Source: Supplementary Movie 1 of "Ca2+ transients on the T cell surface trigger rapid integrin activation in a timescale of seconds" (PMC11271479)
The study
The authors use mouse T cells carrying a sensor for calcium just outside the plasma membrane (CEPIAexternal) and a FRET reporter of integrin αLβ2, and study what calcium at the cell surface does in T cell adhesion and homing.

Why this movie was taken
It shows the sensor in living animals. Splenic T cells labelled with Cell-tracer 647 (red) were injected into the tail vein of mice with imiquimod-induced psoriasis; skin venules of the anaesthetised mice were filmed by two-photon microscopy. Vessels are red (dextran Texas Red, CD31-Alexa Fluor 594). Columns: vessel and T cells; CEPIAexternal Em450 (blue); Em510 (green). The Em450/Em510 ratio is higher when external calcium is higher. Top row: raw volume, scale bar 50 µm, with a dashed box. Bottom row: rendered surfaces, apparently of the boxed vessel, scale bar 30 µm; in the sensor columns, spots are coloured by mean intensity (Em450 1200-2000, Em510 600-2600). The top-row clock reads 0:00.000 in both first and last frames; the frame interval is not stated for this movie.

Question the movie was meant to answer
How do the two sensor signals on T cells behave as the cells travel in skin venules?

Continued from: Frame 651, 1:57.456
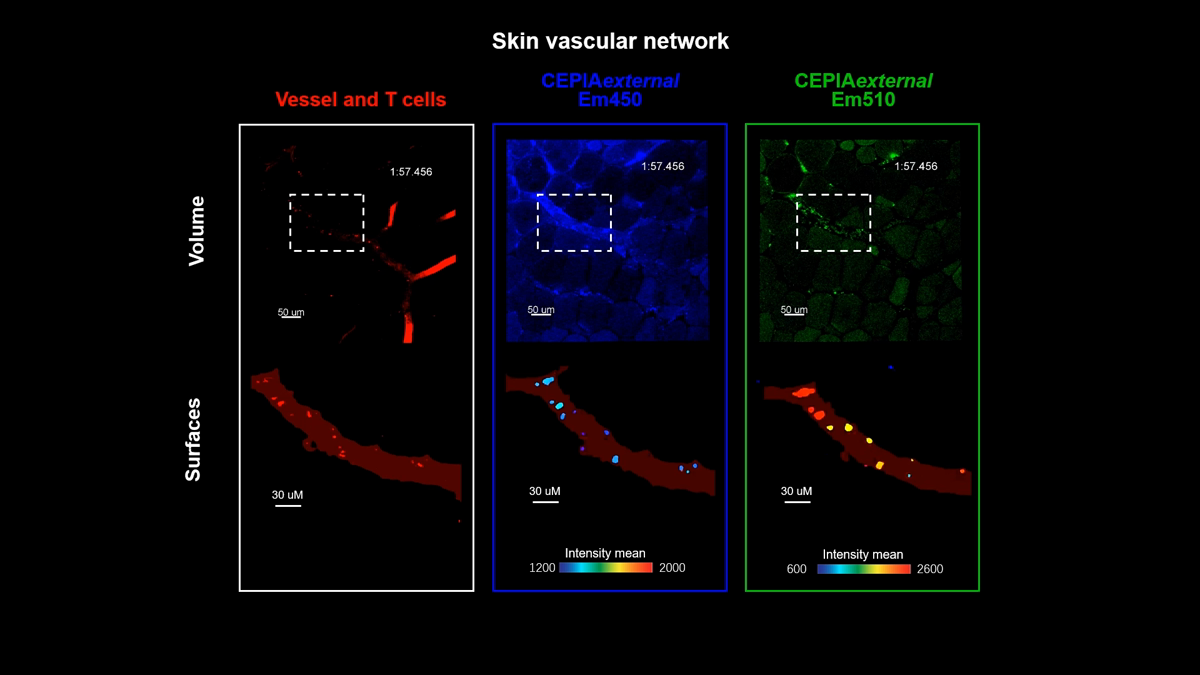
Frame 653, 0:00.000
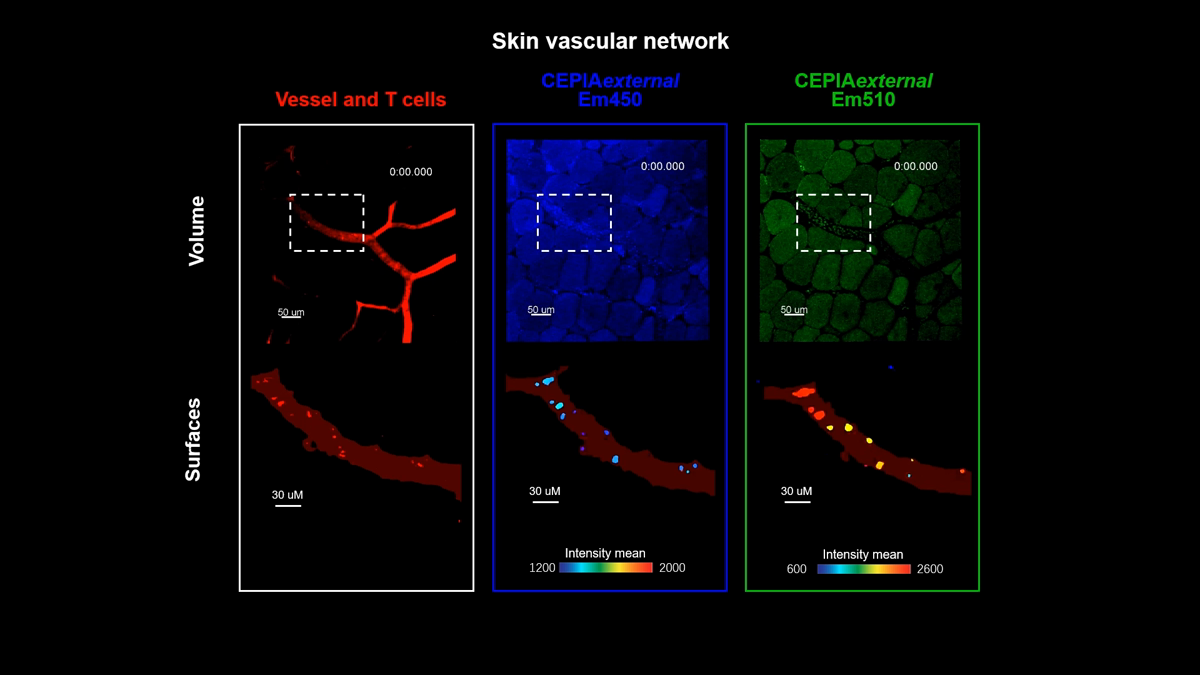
The T cells do nothing new here: the raw volume has returned to its starting image while the rendered surfaces keep their final one, so the refilled venule is not reperfusion and the unchanged spots do not show further retention.

The return does allow a direct start-to-end comparison. At the start, dextran fills the trunk and branches and the adipocytes are filled with signal. By the end, much of the vessel is dark and adipocyte interiors are dimmer: two sampled cells kept about a fifth of their Em510 signal and about half of their Em450, after a smooth decline without displacement. Photobleaching explains that better than tissue drift. Dextran remains bright where vessels enter the field and is lost farther in, so bleaching of slowly exchanging plasma may explain part of the apparent perfusion loss.

Many sites persisted, with tracer support for adherent T cells at the tip, the pair and mid-vessel. The raw sensor signal rose along the vessel in both channels, and bright Em510 spots also strengthened outside it. A relative gain in Em510 could mean less calcium-bound sensor, but without background-corrected, synchronous ratios on tracked cells it does not establish a calcium fall.

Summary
T cells leave blood by tethering and rolling on inflamed endothelium, then arresting when activated integrins such as αLβ2 bind ICAM-1. CEPIAexternal reports calcium just outside their membrane, through Em450 relative to Em510.

T cells roll from the junction toward the forked, dim end of the boxed venule at about 18 to 25 µm/s. Tracer-positive cells do so between about 0:13 and 0:20, and single Em450-positive cells at 0:13 to 0:17 and 1:14 to 1:20. One cell creeps to rest by 0:58 and is lost after 1:12. Retained sites accumulate from about 0:33 and occupy most of the dim half by 1:15. The tracer rendering repeats the Em450 rendering about 24 seconds later, both for rollers and for most retained sites, so these are labelled T cells rather than fixed autofluorescence.

Em510 is sparse at first, is present at several retained sites by 1:15, and reaches the top of its range at the tip and pair by 1:44. The rendered images stop changing between 1:46 and 1:50, so later retention is not shown. Dextran fades, partly refills the trunk by 1:44, then drains again. Adipocytes dim smoothly in place, which points to photobleaching rather than a large drift.

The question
The movie answers this partly. Rolling cells are followed by Em450 over several seconds; Em510 gives mostly brief spots early and strong, lasting spots on retained cells. This direction fits less calcium-bound sensor, so lower surface calcium, on cells that have arrested. It is an inference. The rendered columns are not synchronous: tracer lags Em450 by about 24 seconds, and Em510 runs about 14 seconds ahead of the displayed clock. Which sensor signal comes first on a cell therefore cannot be read by comparing columns. Raw Em450 also rises along the vessel, Em510 brightens in tissue outside it, scales differ, and no ratio is shown. A companion movie of one cell moving slowly to arrest shows both signals, and its legend reports that Em510 increases until arrest. That agrees with the retained-cell pattern here but does not supply a ratio for it.

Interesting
First, plasma dextran is lost from the boxed venule and trunk while vessels stay bright where they enter the field, and a refill comes and goes. Slow, intermittent plasma exchange combined with bleaching could do this, and low shear would favour T cell retention. The paper's legend instead attributes falling red signal to quenching as T cells adhere; that would not by itself explain loss in the trunk and its refill. Confidence is moderate. Line-scan blood velocity at low laser power would test it.

Second, retained cells cluster toward the dim, forked end, which rollers reach last. Disturbed flow or locally high ICAM-1 or chemokine could favour arrest there. Confidence is low, with one vessel filmed. Mapping ICAM-1 and shear across many venules, with αLβ2 blockade, would test it.

Third, Em510 rises on retained T cells and at bright spots outside the venule together. A real fall in surface calcium, a light-induced change, or growing background could each contribute, so confidence in a calcium reading is low. Background-corrected ratios on tracked cells, with a calcium-insensitive sensor and a cell-free vessel as controls, would separate them.

